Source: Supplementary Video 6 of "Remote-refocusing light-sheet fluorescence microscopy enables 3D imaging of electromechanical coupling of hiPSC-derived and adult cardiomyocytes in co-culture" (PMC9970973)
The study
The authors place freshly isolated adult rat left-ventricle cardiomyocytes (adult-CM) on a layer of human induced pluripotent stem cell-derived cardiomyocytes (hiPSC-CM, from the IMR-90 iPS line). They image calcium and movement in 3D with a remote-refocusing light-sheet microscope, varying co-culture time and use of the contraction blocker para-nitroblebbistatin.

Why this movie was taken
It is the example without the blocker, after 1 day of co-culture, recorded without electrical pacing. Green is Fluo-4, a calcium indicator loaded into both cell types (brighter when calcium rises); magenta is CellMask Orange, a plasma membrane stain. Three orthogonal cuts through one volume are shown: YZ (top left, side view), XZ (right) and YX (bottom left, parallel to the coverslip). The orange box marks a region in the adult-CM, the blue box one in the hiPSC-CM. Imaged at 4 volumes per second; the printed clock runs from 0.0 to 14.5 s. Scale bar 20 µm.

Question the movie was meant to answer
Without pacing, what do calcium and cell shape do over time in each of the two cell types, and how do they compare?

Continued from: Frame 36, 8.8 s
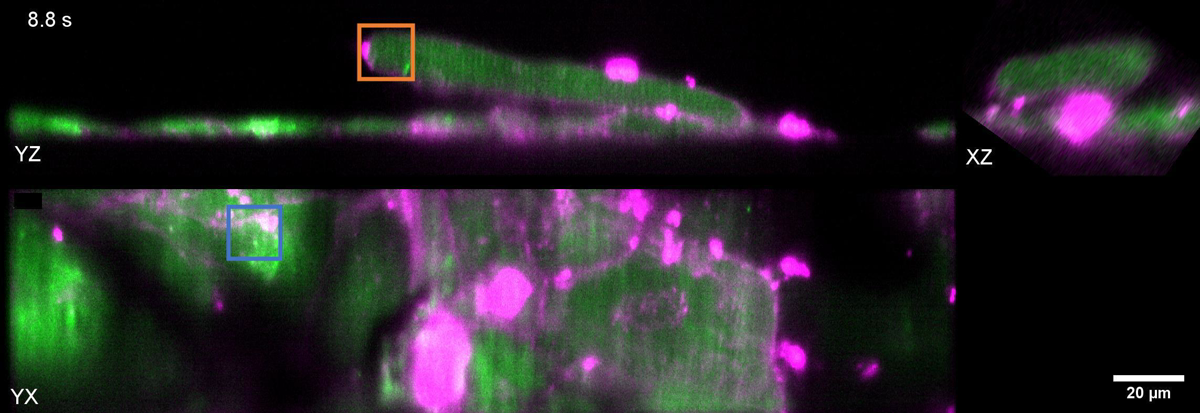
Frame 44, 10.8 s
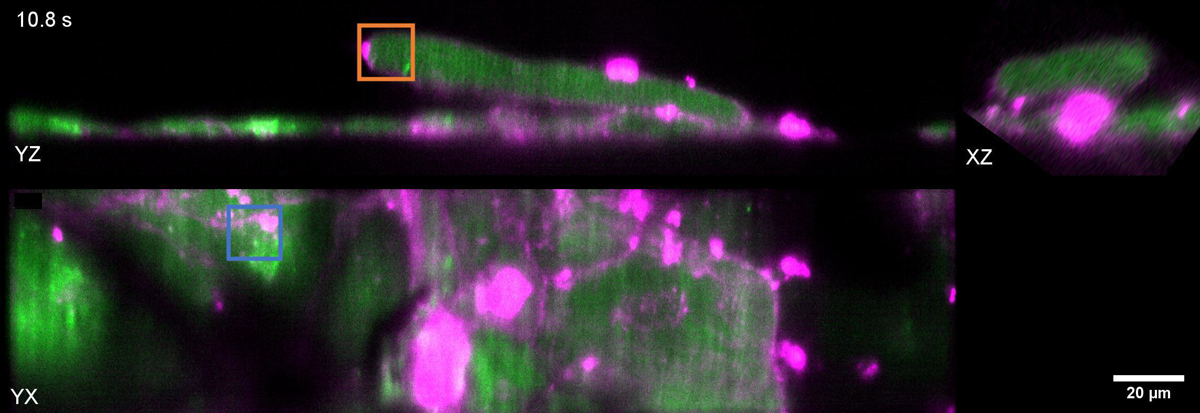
The hiPSC-CM sheet completes calcium clearance from its second beat and settles into diastole, with no third beat yet. Fluo-4 in the boxed cell and its neighbours slips a little further until about 9.5 s, then stays nearly level to 10.8 s, so SERCA and Na/Ca exchange have probably brought calcium back to a balance between leak and removal. This plateau comes about 3.5 s after onset, as after the first beat. The level is again somewhat higher than before: resting Fluo-4 in most hiPSC-CM is roughly 5 to 20% above the previous pause, while the CellMask stain is steady. Resting calcium may be creeping up with each beat or under the imaging light, or more dye may be becoming active. Any pacemaker depolarisation under way produces no visible calcium ramp. If the first interval of about 5.4 s repeats, the next beat is due near 11.5 s.

The bodies attached to the broad neighbour stay put, so the sheet is mechanically relaxed too. The adult cell's length is unchanged and it shows no wave, but its Fluo-4 too has crept up, by about 10% since 2.5 s, evenly along the cell.

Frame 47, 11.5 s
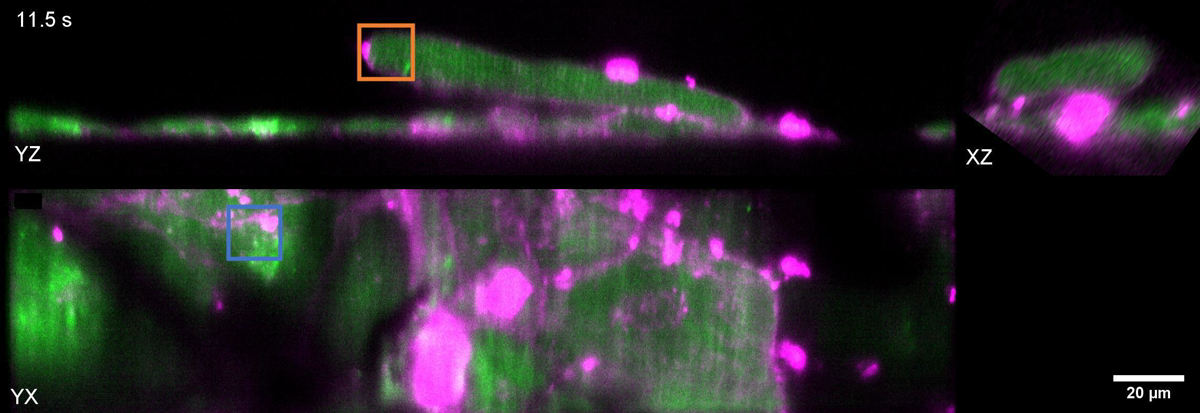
The hiPSC-CM sheet is still resting in diastole, with its third beat due about now. Fluo-4 in the boxed cell, its neighbours and the compact cell under the adult myocyte stays level from 10.8 to 11.5 s, with no patch brightening ahead of the rest. The pause since the second beat began has reached about 5.4 s, essentially the first interval, so the sheet is keeping to its rhythm rather than running late.

The level trace shows that the pacemaker drift to threshold proceeds without a measurable rise in bulk calcium. Funny current, inward Na/Ca exchange current driven by small local releases, or both could supply it, but local release is too small or too brief to see here. The adult cell's IK1 could in principle hold coupled hiPSC-CM near rest, but nothing here shows such coupling.

The sheet stays mechanically still, and the adult cell's length and evenness of Fluo-4 are unchanged.

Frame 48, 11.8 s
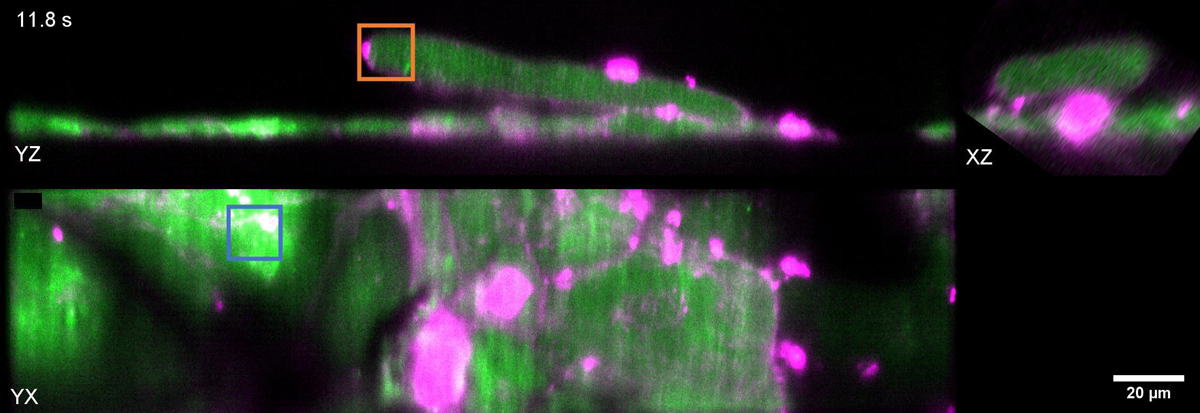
The hiPSC-CM sheet has fired its third spontaneous beat on schedule. Between 11.5 and 11.8 s, Fluo-4 jumps in the boxed cell and in every other hiPSC-CM in view, again with no earlier ramp. Even the cells scanned first have made about a third of their rise and those scanned last about three quarters, so this beat began at or just before the start of the volume, near 11.7 s. The interval since the second beat is therefore about 5.6 s against about 5.4 s before, a difference too small to claim irregularity at this sampling. A steady pace fits a stable pacemaker process in the sheet.

The compact cells under the adult myocyte and beside the rounded bodies are already about 60% and 40% of the way up, each as far as its place in the scan predicts. They therefore do not lag the boxed cell, and a shared excitation of the whole sheet explains the pattern.

The attached bodies have moved by no more than about 0.1 µm, as expected this early. The adult cell keeps its length and shows only a slight brightening in step with the sheet.

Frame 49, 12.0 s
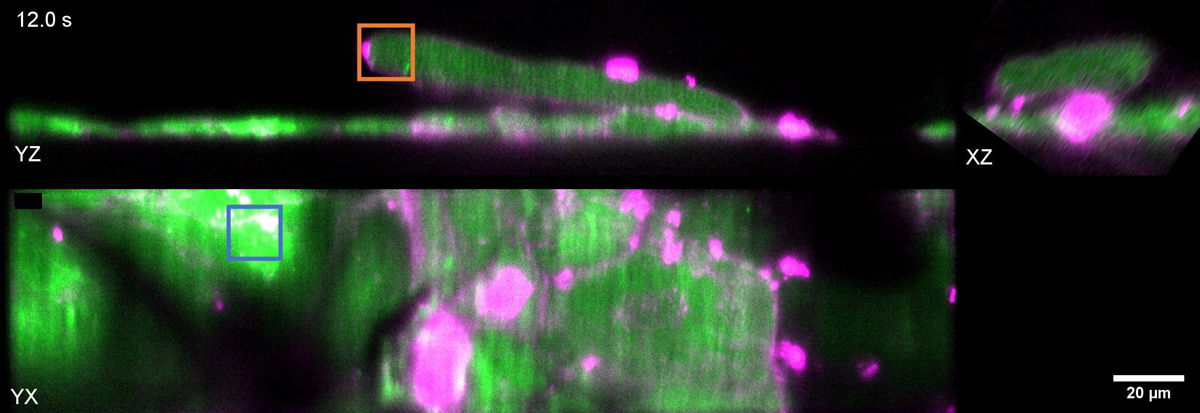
The third beat now involves the whole hiPSC-CM sheet, and its calcium is still rising. All cells outside the brightest area are about 70 to 90% of the way up in Fluo-4: both compact cells, under the adult myocyte and beside the rounded bodies, and the broad neighbour around its dim nuclear zone. The boxed cell's lower tip has caught up as well, so its uneven start fits the volume scan rather than release limited to one end.

The same cells have now joined three beats. With the scan taken into account they rise together each time, which makes shared excitation, probably through gap junctions, more convincing and leaves no need for a slower group of cells.

The first sign of shortening is present: bodies on the broad neighbour's outer border and the rounded bodies opposite have each moved about 0.3 µm toward each other. The adult cell's length is unchanged. It brightens slightly, by about 5%, most at the end near the sheet, as in the earlier beats.

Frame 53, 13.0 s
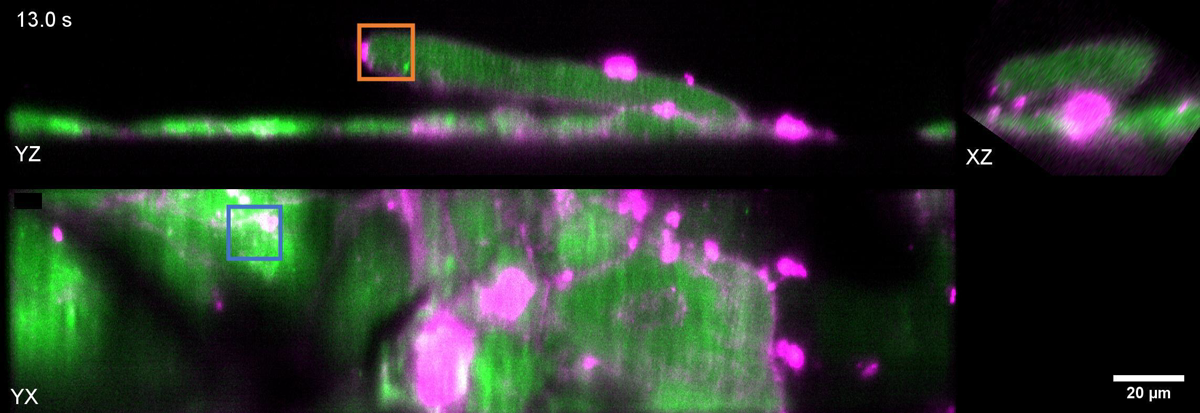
The third beat passes its calcium peak in the hiPSC-CM sheet and the sheet shortens, repeating the earlier sequence. Fluo-4 peaks at 12.2 to 12.5 s in the compact cells and the broad neighbour and has lost about a third to a half of its rise by 13.0 s. The boxed cell, at the display's maximum near the peak, is clearly lower by then too, so SERCA and Na/Ca exchange probably now outpace calcium entry and release.

Bodies on the broad neighbour's outer border reach about 1.1 µm inward at 12.8 s, and the rounded bodies opposite move as far toward them. A third shortening of the same size at a similar delay rules out drift and ties contraction to the calcium transient.

The adult cell shows no large global transient and no shortening of its own. It is again carried bodily, by about 0.3 µm along its length with up to 0.9 µm of lift at the end on the sheet. The bright speck at the lower edge of its boxed free end stands out more at 13.0 s, as it did at this phase of both earlier beats; it is present throughout and changes as the cell moves, so it is probably trapped dye rather than a local calcium release.

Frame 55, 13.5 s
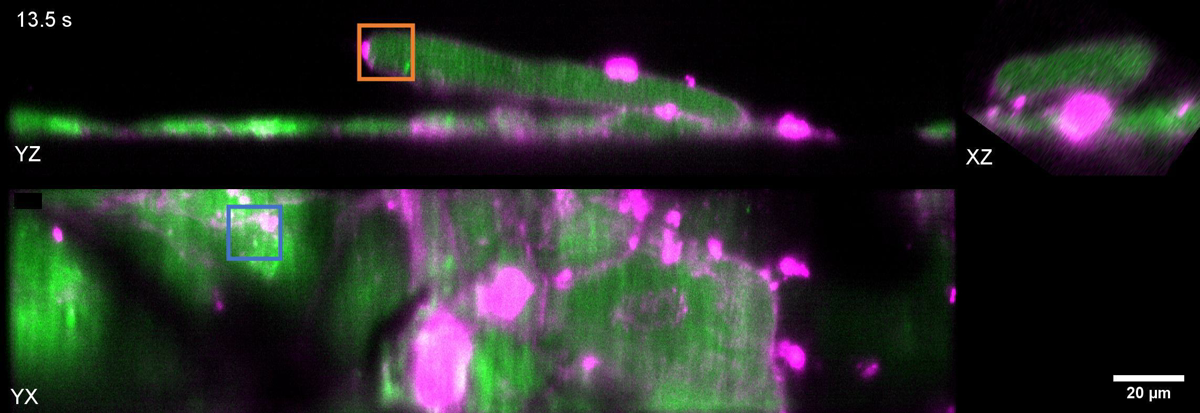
The hiPSC-CM sheet has passed from shortening into relaxation for the third time, with calcium still well above rest. Fluo-4 falls at both steps in the boxed cell, its neighbours, the compact cells and the broad neighbour, each fairly evenly, so SERCA and Na/Ca exchange are probably clearing calcium throughout the sheet.

Bodies on the broad neighbour's outer border move back outward by about 0.6 µm, and the rounded bodies at its other side return by about 0.6 µm the opposite way, so the sheet between them is re-lengthening. This begins about 1.5 s after onset, as in both earlier beats, so relaxation timing is reproducible and is probably set by calcium removal and cross-bridge detachment.

The adult cell slides back to its resting position with its length unchanged. The speck at its free end fades toward its usual brightness as the cell returns. It has been in place since the start, whereas a calcium spark normally lasts only tens of milliseconds, so a fixed deposit of trapped dye seen from a slightly different position is the likely explanation.

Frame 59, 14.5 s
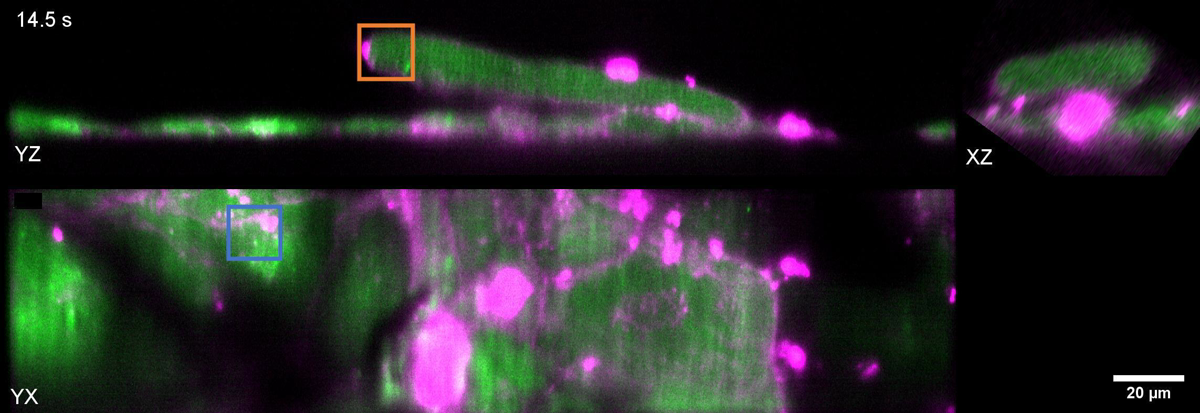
The hiPSC-CM sheet is late in clearing its third calcium transient as the recording ends, about 2.8 s after onset. Fluo-4 falls further in the boxed cell, its neighbours and the compact cell beside the rounded bodies, in modest, even steps, so SERCA and Na/Ca exchange are probably still working toward diastole; after the earlier beats the level settled only about 3.5 s after onset. The bodies on the broad neighbour are within about 0.2 µm of rest, so re-lengthening is nearly complete before calcium has fully recovered, as before.

The adult cell's length and banding are unchanged. Its Fluo-4 is about 20% higher than at the start, but it rose mostly as a slow, even creep, with a few per cent of extra brightness during each sheet beat that sheet light could explain. Across three spontaneous hiPSC-CM beats it showed no clear transient and no active contraction, although the sheet moved it each time. After one day, the sheet therefore does not visibly drive it, probably because gap-junction coupling is absent or too weak to overcome its IK1. A very small synchronous transient cannot be excluded, and without pacing neither can reduced excitability.

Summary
Spontaneous hiPSC-CM action potentials probably open calcium channels and trigger store release; SERCA and Na/Ca exchange then clear the calcium while cross-bridges detach. The sheet beat three times, with Fluo-4 rises first seen at 0.8, 6.0 and 11.8 s. Allowing for where each beat fell within the volume scan, the intervals are about 5.4 and 5.6 s, a nearly steady 11 beats per minute. All hiPSC-CM in view rose together and peaked 0.5 to 0.8 s after the first visible rise; shared timing suggests gap-junction coupling. The broad neighbour and the rounded bodies beside it drew together by roughly 1 µm from each side, most at about 1.8, 7.2 and 12.8 s, and relaxed about 1.5 s after each onset. Fluo-4 settled about 3 to 3.5 s after onset in the first two beats; the third was still decaying at 14.5 s. The adult-CM kept its length and showed no clear transient. Each contraction of the sheet slid it bodily by 0.3 to 0.5 µm and lifted its lower end by about 1 µm.

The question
The movie answers the question clearly for the hiPSC-CM and fairly clearly for this adult-CM. Without pacing, the hiPSC-CM produce repeated slow calcium transients, roughly doubling Fluo-4 or more in many cells, with weak shortening. The sheet is dim at 0.5 and 11.5 s and bright at 1.2 and 6.5 s. The adult-CM moves with each beat but passively, because the shift is the same along its length. Its Fluo-4 rises in step with the sheet by only about 5% at the free end and 20% near the sheet. The cell-free gap beneath it brightens by a similar amount, so stray light is the likelier source; a very small synchronous transient cannot be excluded. In a companion recording with the blocker, an adult-CM brightens by about 40% within one volume. Why this one stays silent is not answered: weak coupling, strong IK1 or lost excitability all fit. One adult-CM cannot represent every co-culture. The boxed hiPSC-CM reaches the display's maximum at each peak, so its amplitude and peak time cannot be read.

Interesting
First, resting Fluo-4 creeps up in every hiPSC-CM and by about 20% in the adult-CM, while the membrane stain is steady, and the lower half of the boxed cell stays clearly brighter after the first beat. Rising diastolic calcium, an effect of the imaging light, or continued dye activation all fit; confidence in the rise is high, in its cause low. A ratiometric indicator and a lower light dose would separate them.

Second, a cell at the sheet's far end, beyond a dark gap, is bright at rest and brightens by only about 20 to 35% with each beat, decaying slowly. It shares the excitation, but may hold high resting calcium or heavy dye; confidence in its participation is high. Ratiometric calcium imaging would help.

Third, the sheet re-lengthens while Fluo-4 is still elevated. Calcium may already be below the myofilament threshold, or dye unbinding may prolong the signal; confidence is moderate. A lower-affinity indicator, with and without para-nitroblebbistatin, would test this.

